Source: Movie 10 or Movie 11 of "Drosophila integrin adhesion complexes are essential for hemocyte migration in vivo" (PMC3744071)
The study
The authors film hemocytes (fly immune cells) of the dorsal patches in living pupae, through the transparent cuticle, and use hemocyte-specific RNAi to test what integrins and other adhesion-related proteins do in their migration and polarization.

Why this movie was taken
It is part of the wounding assay. Hemocytes express GFP under hmlΔ-GAL4 (shown in white) together with an RNAi against either rhea (talin homologue; Movie 10) or fermitin 1 (kindlin 1 homologue; Movie 11). Left panel, "before": 10 time points before wounding, clock 03:00 to 03:18. Right panel, "after": 30 time points after a pulsed UV laser wound to the dorsal epithelium, clock 03:21 to 04:19. The clock appears to be hours:minutes after pupa formation; frames are 2 min apart. The white circle at the start of the right panel presumably marks the wound. Line-scanning confocal, 40× objective. Scale bars 10 µm.

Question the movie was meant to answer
How do the shape, protrusions and movement of these RNAi-expressing hemocytes compare before and after wounding?

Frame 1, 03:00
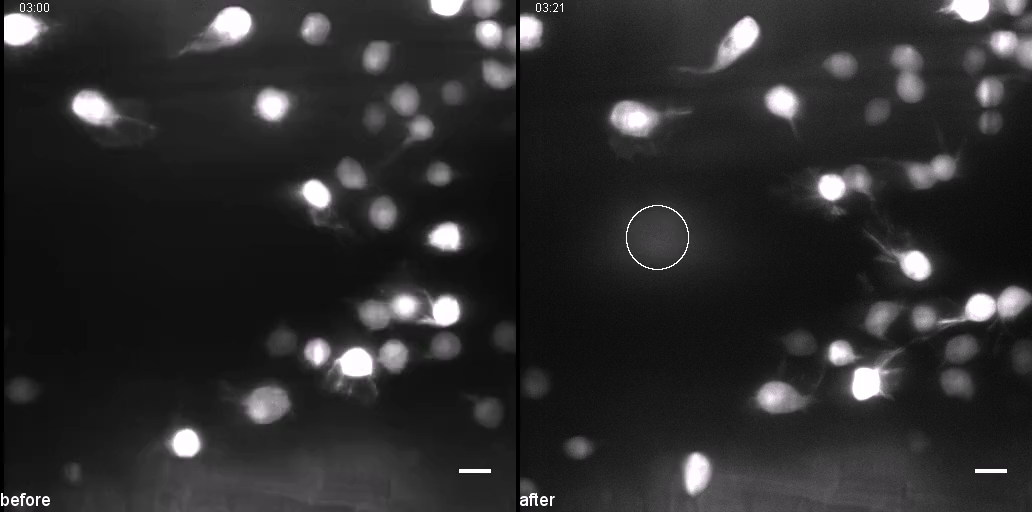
These are hemocytes, the fly's macrophage-like immune cells, in the dorsal patches beneath the pupal epidermis. Cytoplasmic GFP driven by hmlΔ-GAL4 outlines their bodies and protrusions. A hemocyte normally crawls by pushing out actin-rich lamellae and filopodia, gripping the matrix through integrins and pulling its body forward. Talin couples integrins to actin, and kindlin helps activate them. RNAi here targets one of the two, so the test is whether cells with probably weakened adhesion can still polarize and migrate, and whether epithelial damage, which attracts hemocytes in wild-type flies, changes their behaviour.

Before wounding, most hemocytes have compact bodies about 10 µm across, yet several carry faint, veil-like lamellae or fine spikes, and one trails into a long tapering process. They can therefore still build protrusions, and these share no common direction. Dimmer, smoother cells may lie out of focus or express less GFP.

In the first post-wound frame, no hemocyte has reached the marked site; the nearest lies roughly 40 µm away. One cell extends a bundle of spikes broadly toward the wound side, while a bright neighbour points its own away. This early, such protrusions could predate the injury, so they do not yet show a wound response.

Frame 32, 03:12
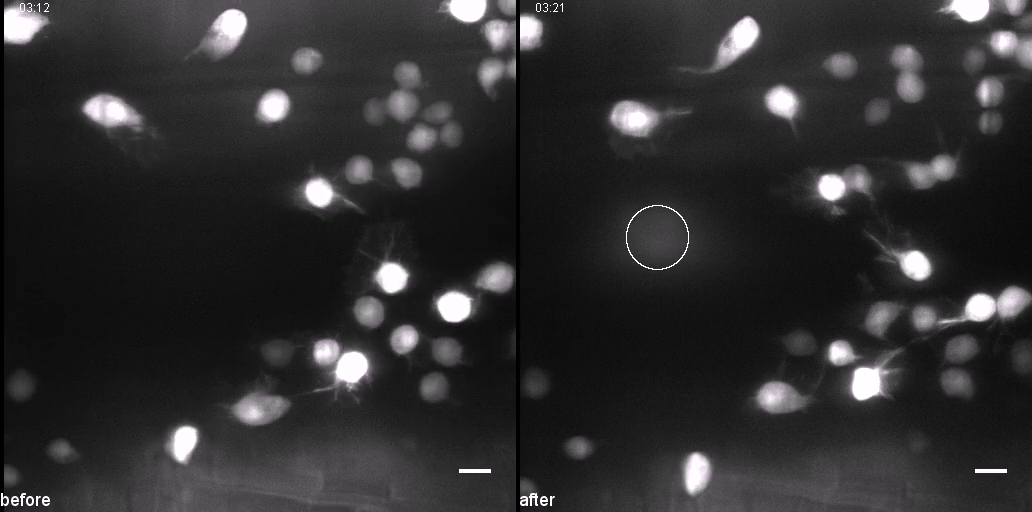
Before wounding, these hemocytes are not simply stuck: some move their bodies, and nearly all the bright ones keep remodelling their protrusions. In the central cluster, one cell first extends a narrow process toward its neighbours, then shifts about 17 µm their way by 03:08, roughly half of it in one 2-minute step, until the bodies touch. The neighbour it reaches spreads a spiky, veil-like lamella on the side away from the group, and its body follows by about 8 µm, mostly after 03:08. Protrusion before translocation suggests actin-driven crawling with enough residual grip for traction. Embryonic hemocytes repel one another on contact, but this is defective without the β-integrin (PMC4194352), and spikes on this side preceded the contact.

The cluster also loses a member before any injury: three bright cells at 03:10 are two at 03:12. One, probably the newcomer, has detached, jumped away or left focus. Other bright cells rebuild their spikes every few minutes yet barely advance, as if protrusion were poorly coupled to traction. The post-wound panel has not advanced, so it adds nothing yet.

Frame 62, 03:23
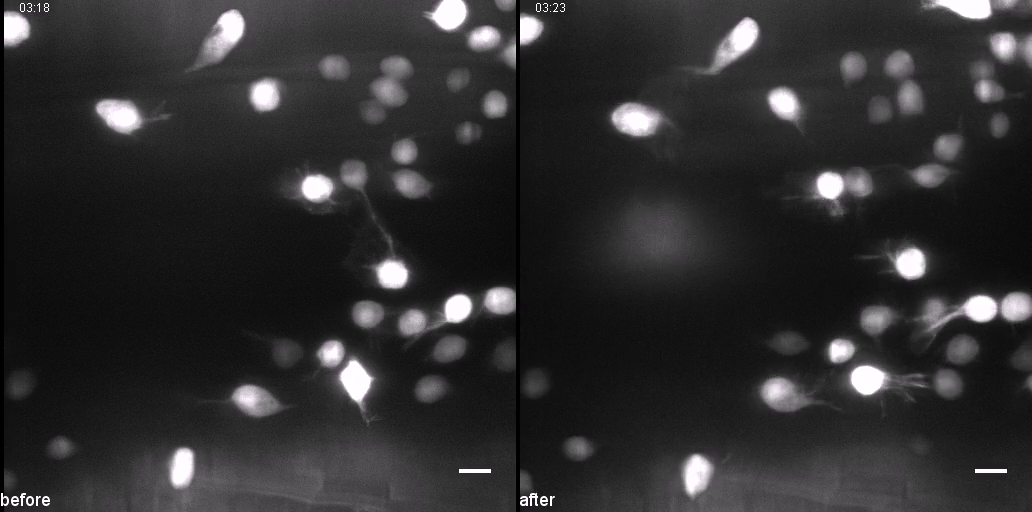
Before wounding, hemocytes keep building long protrusions without their bodies following. The central bright cell's short spikes, set in a veil-like lamella, give way to a process about 25 µm long that reaches a dim neighbour by 03:18, yet its body moves only about 1 µm. The neighbour may have contributed to this process. A smooth, round cell nearby grows a bundle of spikes from 03:14, also nearly in place. Actin assembly and bundling therefore seem largely intact, while weak integrin–actin coupling may limit traction. The lowest bright cell does the reverse: it elongates and slides about 8 µm between 03:12 and 03:18 with no visible process, by crawling on unresolved protrusions or by passive drift.

In the first 2 minutes after the first post-wound frame, no directed response appears. The central cell's spikes shorten and turn more toward the wound, but its earlier process already leaned partly that way, supporting a pre-wound origin. Another cell extends its bundle away, and the nearest hemocyte loses its thin process without approaching. The growing diffuse glow at the wound has no cell outline; it is probably damaged-tissue autofluorescence, not recruited hemocytes.

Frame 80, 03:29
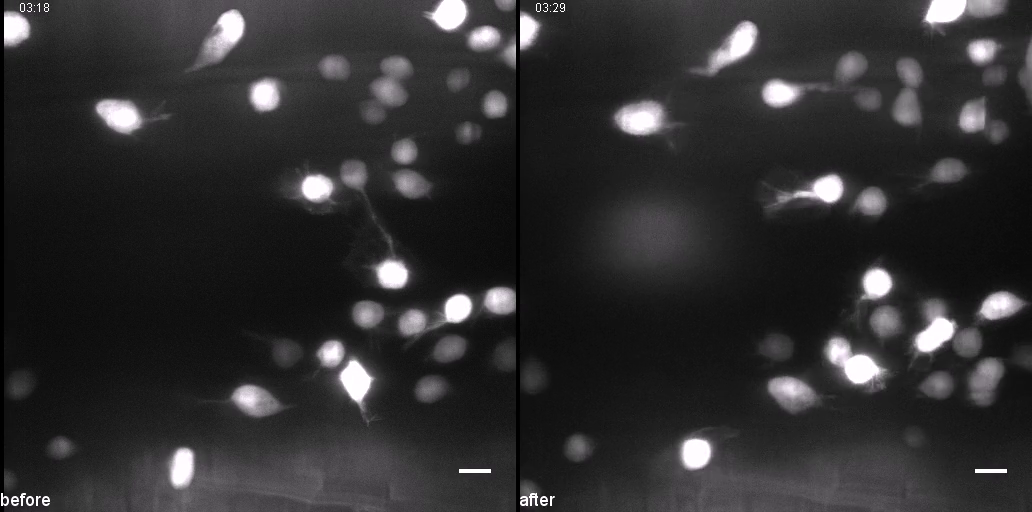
By 6–8 minutes after the first post-wound frame, some hemocytes couple protrusion to movement, so traction is intermittent, not simply absent. The central cell, which barely moved while reaching out before wounding, now travels about 12 µm obliquely wound-ward, its wound-facing spikes broadening into a veil before largely retracting. Further from the wound, a hemocyte holds a long bundle while creeping about 5 µm by 03:27, then appears about 12 µm further along it at 03:29 as a two-lobed body. It has either elongated, probably by actomyosin contraction against residual anchorage, or been caught twice in mid-jump. That bundle's orientation predates injury, so its approach is weak evidence for chemotaxis.

The bright cell above the central one gathers a fan of spikes into a roughly 15 µm wound-facing bundle, yet its body stays put. It has just parted from a dim neighbour on its opposite side, so contact repulsion could also explain this polarity. Another hemocyte extends a process away from the wound, and the nearest one does not approach. Recruitment is therefore not coordinated, and no hemocyte has reached the wound.

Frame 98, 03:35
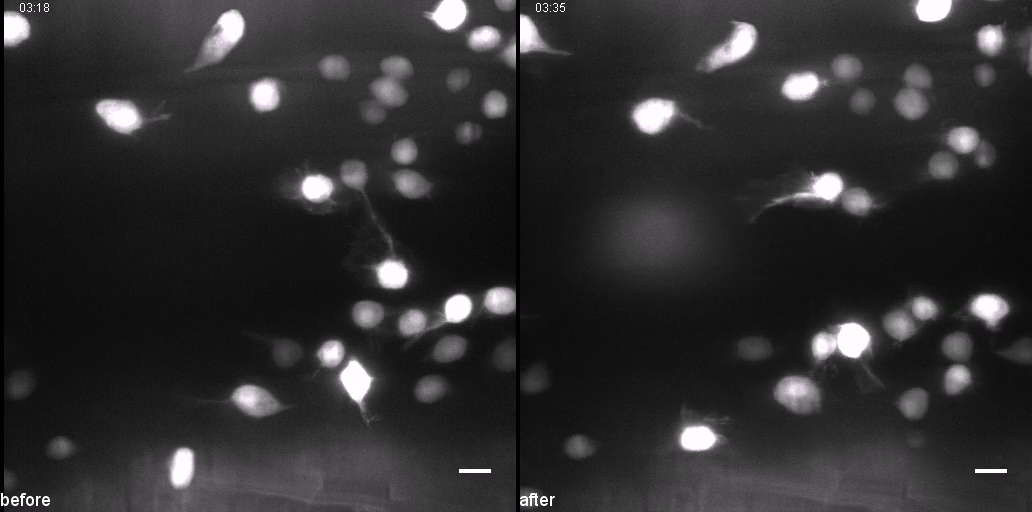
Some hemocytes now leave the lattice faster than they could plausibly crawl. The central bright cell, advancing only about 5 µm up to 03:31, is gone from its site by 03:33, and so is a second very bright cell. Their fates can't be traced, but a row of blurred, cut-off cell images appears nearby at 03:31 only, as if one or more cells were swept past during the scan, and a bright cell sits below the cluster at 03:33 only. Passive transport in hemolymph is therefore likely. Weakened anchorage could favour such detachment, though refocusing or a rapid jump remains possible.

Polarity and traction stay separable. The hemocyte facing the wound draws its fan of spikes into a single cable, extending its reach by about 6 µm, while its body stays put. Its dim neighbour comes back into contact by 03:33 without visible repulsion, so contact repulsion is not obviously acting, though contact could still sustain this polarity. Above it, a cell moves about 7 µm along its shortening process, away from the wound. Below, another shifts about 5 µm wound-ward behind new spikes. Recruitment remains uncoordinated, and no hemocyte has reached the wound.

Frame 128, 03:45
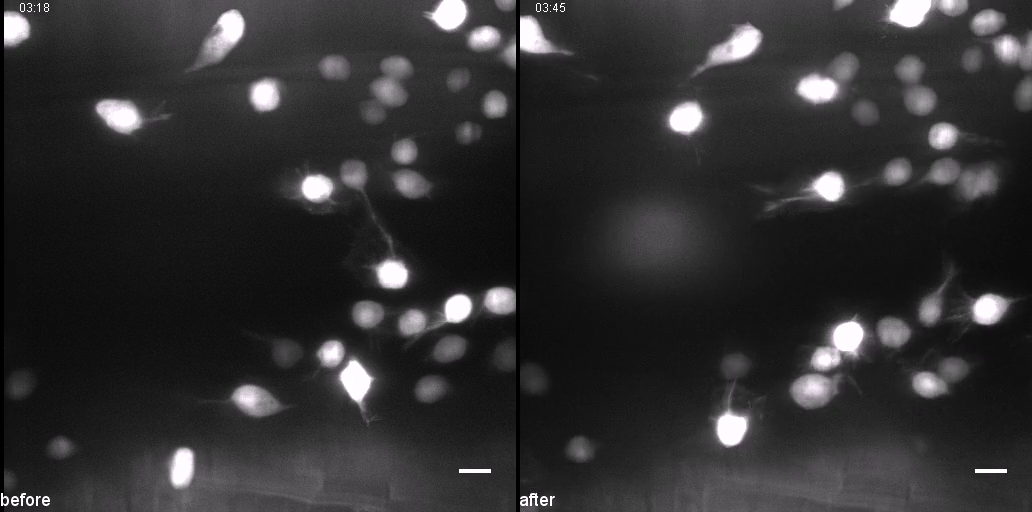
Weakly anchored hemocytes can still crawl where they point, but the wound does not set the direction. The hemocyte nearest the wound moves about 10 µm along its process, mostly by 03:41, then stalls; it travels sideways, staying roughly 38 µm from the wound centre. The lowest bright cell first shifts behind its spikes, again gaining no ground, then builds a process toward a dim neighbour. Both suggest intermittent traction behind self-chosen or locally cued protrusions.

The hemocyte with the wound-facing cable keeps that polarity while its body stays put, though its dim neighbour moves about 13 µm away between 03:37 and 03:41. Close body contact therefore isn't needed to sustain the polarity, although a thin strand still seems to link them. The cable's tip splays into branches, perhaps failing to find firm grip.

Two cells, one blurred, appear beside the central cluster only at 03:41, consistent with passive transit in hemolymph. None has reached the wound.

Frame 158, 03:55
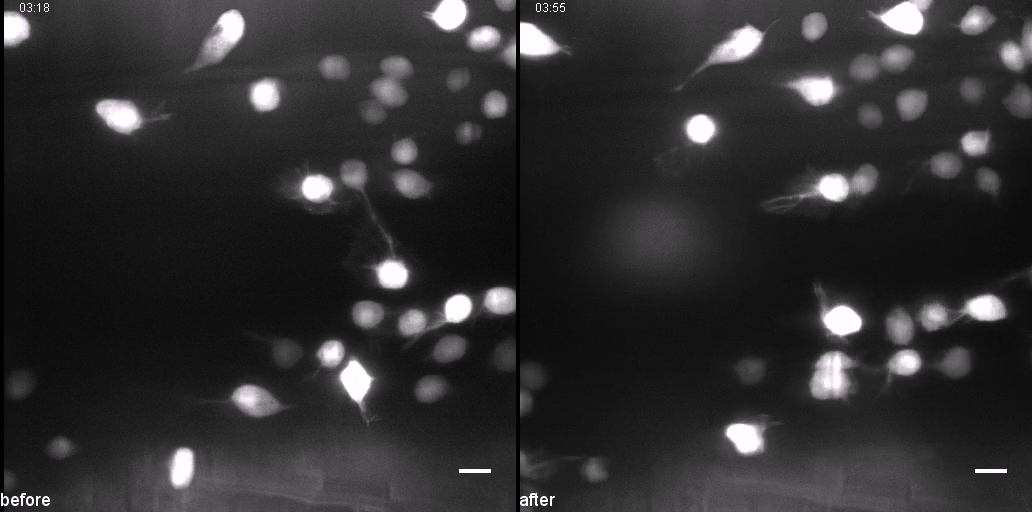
Hemocytes can still reverse polarity within minutes, but wound damage still does not coordinate them. The bright cell beside the central pair moves about 5 µm away from them by 03:49, drawing out a trailing process. This process shortens while a fan of spikes forms on the opposite side by 03:53, condensing into one process. Contact repulsion, as in embryonic hemocytes, may explain this front–rear switch; the new process points only obliquely wound-ward, and the body has not yet followed it.

To its right, another cell grows spikes toward the pair, then jumps about 7 µm that way between 03:53 and 03:55, again suggesting intermittent traction.

The hemocyte nearest the wound broadens its thin process into a faint wound-facing veil, yet travels mostly sideways, gaining only about 2 µm. The lowest bright cell swaps its process for a branched one aimed toward the pair, roughly at right angles to the wound direction, yet its body drifts about 5 µm obliquely to that process and ends slightly further from the wound. The cable-bearing cell stays anchored even after its dim neighbour returns to contact by 03:49. None reaches the wound.

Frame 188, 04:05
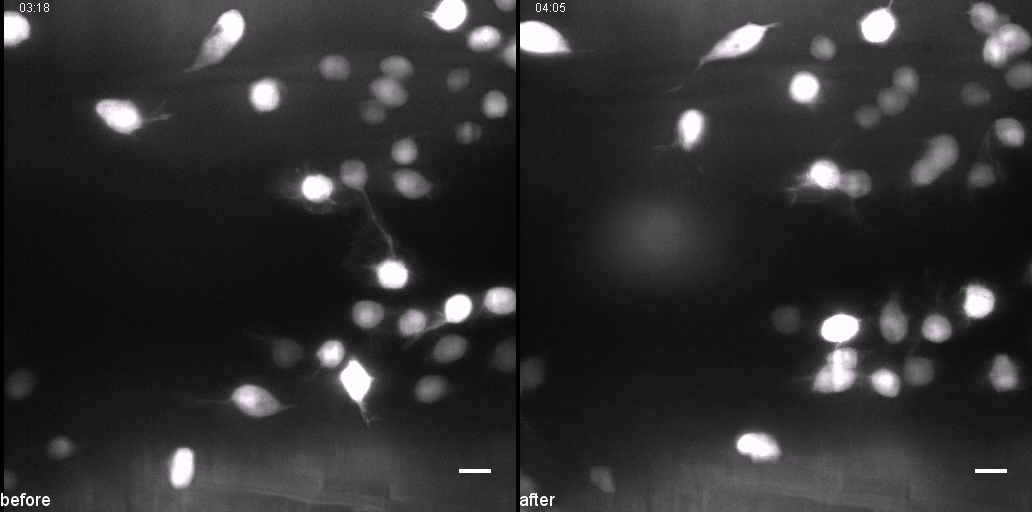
Hemocytes keep making new fronts but rarely stabilize them, consistent with weak integrin–actin coupling. The bright cell beside the central pair loses its oblique process by 03:57 and returns about 4 µm into contact with the pair. This weakens my earlier suggestion of contact repulsion: the polarity switch produced no lasting separation. The cable-bearing cell shortens its reach to roughly half as the cable's tip forks and a veil spreads near its base, and its body shifts about 5 µm, mostly sideways to the wound.

The hemocyte nearest the wound gathers its veil into a thin wound-facing process, retracts it by 03:59, then elongates, yet gains only about 1 µm.

Traction can still follow protrusion: a distant cell sends branched processes ahead and moves about 8 µm broadly wound-ward, but another moves about 11 µm away, trailing processes. With such opposing movements and no arrivals after 44 minutes, recruitment still looks uncoordinated.

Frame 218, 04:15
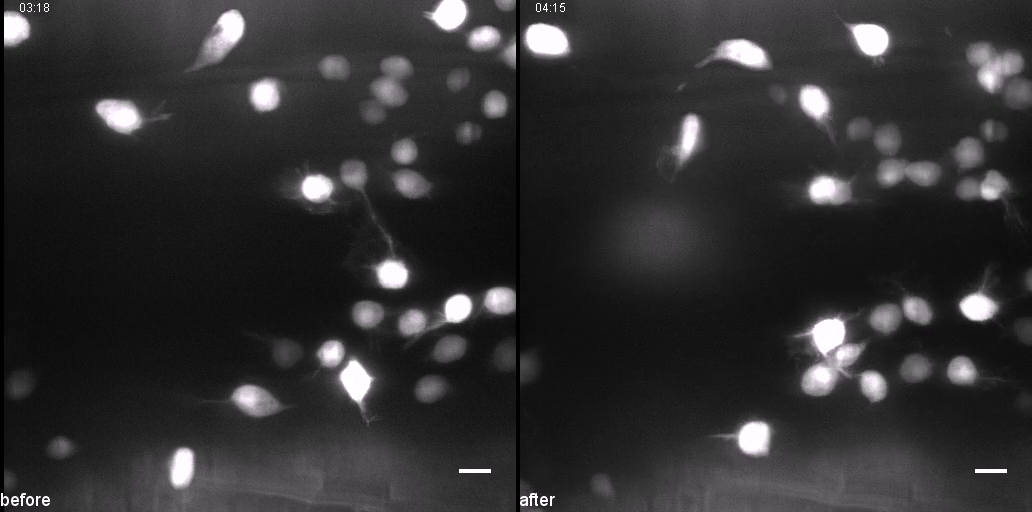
The hemocyte nearest the wound now keeps a wound-facing front for longer. Its faint, frayed veil of spikes persists from 04:07 to 04:15 and the body elongates behind it, but gains only about 2–3 µm. This fits either a late response or another spontaneous front, with actin assembly outpacing traction.

Other fronts still form and collapse independently. The cable-bearing cell loses its long-lived wound-facing process by 04:09; it shifts about 5 µm, mostly sideways, and the spikes then emerging around it and its overlapping dim neighbour favour no single direction. The rightmost bright cell replaces spikes pointing away from the wound with upward ones, almost in place. The lowest bright cell condenses a fan into one process, again hardly advancing.

Traction can still succeed: a dimmer cell projects a bundle from 04:07, then moves about 8 µm broadly wound-ward, while an upper cell travels about 5 µm along its process without approaching. After 54 minutes, none has reached the wound.

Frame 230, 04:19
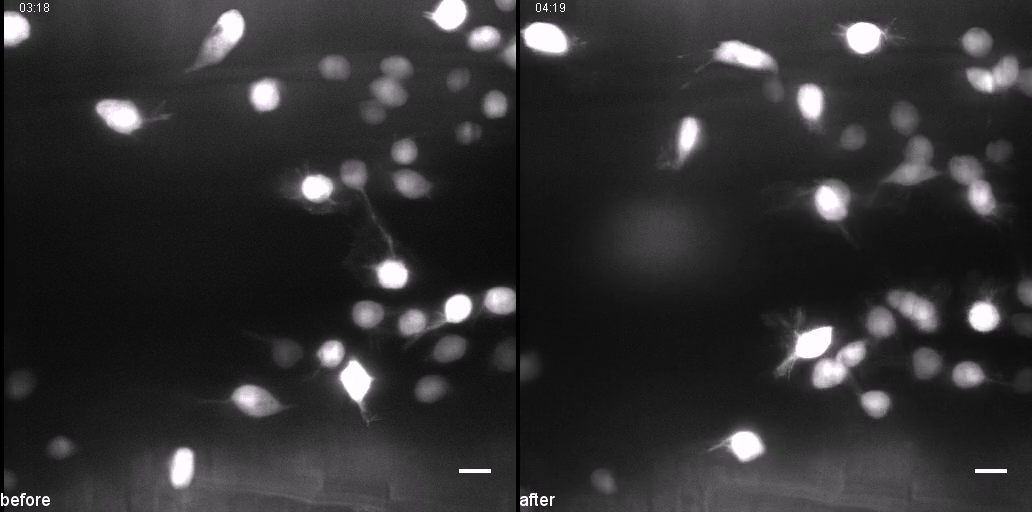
Hemocytes end the movie still polarizing, but without shared direction or sustained advance. Beside the central pair, the bright cell shows the clearest protrusion-then-traction sequence: spikes on its free side fan into a frayed lamella by 04:17, then gather into separate bundles as the body elongates and shifts about 5 µm in all, gaining roughly 3 µm on the wound. Actin assembly and some traction therefore persist, but the free side also faces broadly wound-ward, so neighbour contact could equally set this front.

The hemocyte nearest the wound keeps a shorter wound-facing front and its body stalls, which weakens the idea of a late response. The cable-bearing cell regrows faint processes both toward and away from the wound while shifting about 4 µm sideways. The rightmost bright cell rounds up as its long spikes shrink to a short, faint tuft.

After 58 minutes none has reached the wound. Weak integrin–actin coupling is a probable explanation: elsewhere, loss of talin or kindlin 1 impairs hemocyte migration, while losing integrin-complex components spares repolarization toward wounds (PMC4194352). This movie alone cannot exclude weak wound sensing.

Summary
Hemocytes normally crawl by actin-driven protrusion, integrin grip and body contraction. Here talin or kindlin 1 is targeted by RNAi, probably weakening the grip. Before wounding (03:00–03:18) the cells already build spikes, veils and a process about 25 µm long. Some move by up to about 17 µm, but many protrude almost in place, and one bright cell vanishes from its cluster between 03:10 and 03:12.

After wounding (03:21–04:19) the same behaviours continue. By 03:29 two cells travel about 12 µm, so traction is intermittent rather than absent. Between 03:31 and 03:33 two bright cells vanish from their sites, perhaps carried off by hemolymph. One hemocyte condenses its spikes into a wound-facing cable, conspicuous at 03:45 and lost by 04:09, with little net body movement. Other cells form and reverse fronts independently. The hemocyte nearest the wound moves mostly sideways and ends about 5 µm closer, roughly 33 µm from the wound centre. None is seen to reach the wound.

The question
Partly answered. Before and after wounding, hemocytes have similar compact bodies, short-lived spikes, veils and long processes, and they move in brief bouts (03:00 and 03:18 against 03:23–04:19). Cells that can be followed make a median step of about 1.6 µm per 2 minutes in both periods, with no clear change in movement toward the wound. After wounding, a few sustain wound-facing protrusions, notably the cable-bearing cell (03:45) and, later, the nearest cell (04:07–04:19). Neither makes much progress, while others point or move elsewhere, and no coordinated recruitment follows.

Recruitment does occur in companion movies. In the one that file order marks as the control, a hemocyte starting about 48 µm away comes within roughly 10 µm of the wound centre in 14 minutes; in the other movie of the talin/kindlin 1 pair, cells reach the wound's edge within about 20 minutes. The lack of arrivals here is therefore probably a real deficit, though each condition is a single pupa with its own wound size and cell positions.

The step measure leaves out vanishing cells and jumps beyond about 9 µm, the before period is three times shorter, and polarity was not quantified. The movie alone cannot separate poor traction from poor wound sensing. Published work favours traction: loss of talin or kindlin 1 impairs hemocyte migration, while losing integrin-complex components spares repolarization toward wounds (PMC4194352). The movie also cannot say whether talin or kindlin 1 is the target.

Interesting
1. *A long-lived cable with little advance (about 03:29–04:07).* Polarity may outlast productive traction, or a neighbour may hold the body back. Decoupling is moderately certain; its cause is not. Test: image actin and an adhesion marker, sever the cable or the strand to its neighbour, and compare with control cells.

2. *Bright hemocytes look spikier than dim, round ones.* GAL4 drives both GFP and RNAi, so bright cells may have the stronger knockdown yet still protrude. Low confidence: dim cells may be deeper, with thin protrusions too faint to see. Test: collect z-stacks, add a GAL4-independent marker and measure target protein per cell.

3. *Hemocytes disappear abruptly (03:10–03:12, 03:31–03:33), and others appear for one time point (03:33, 03:41, 03:57).* Weak anchorage may let hemolymph carry cells away; since one disappearance precedes wounding, injury is not required. Low to moderate confidence: refocusing or rapid jumps could look alike. Test: fast volumetric imaging with tracer beads, comparing detachment rates in control and RNAi pupae.

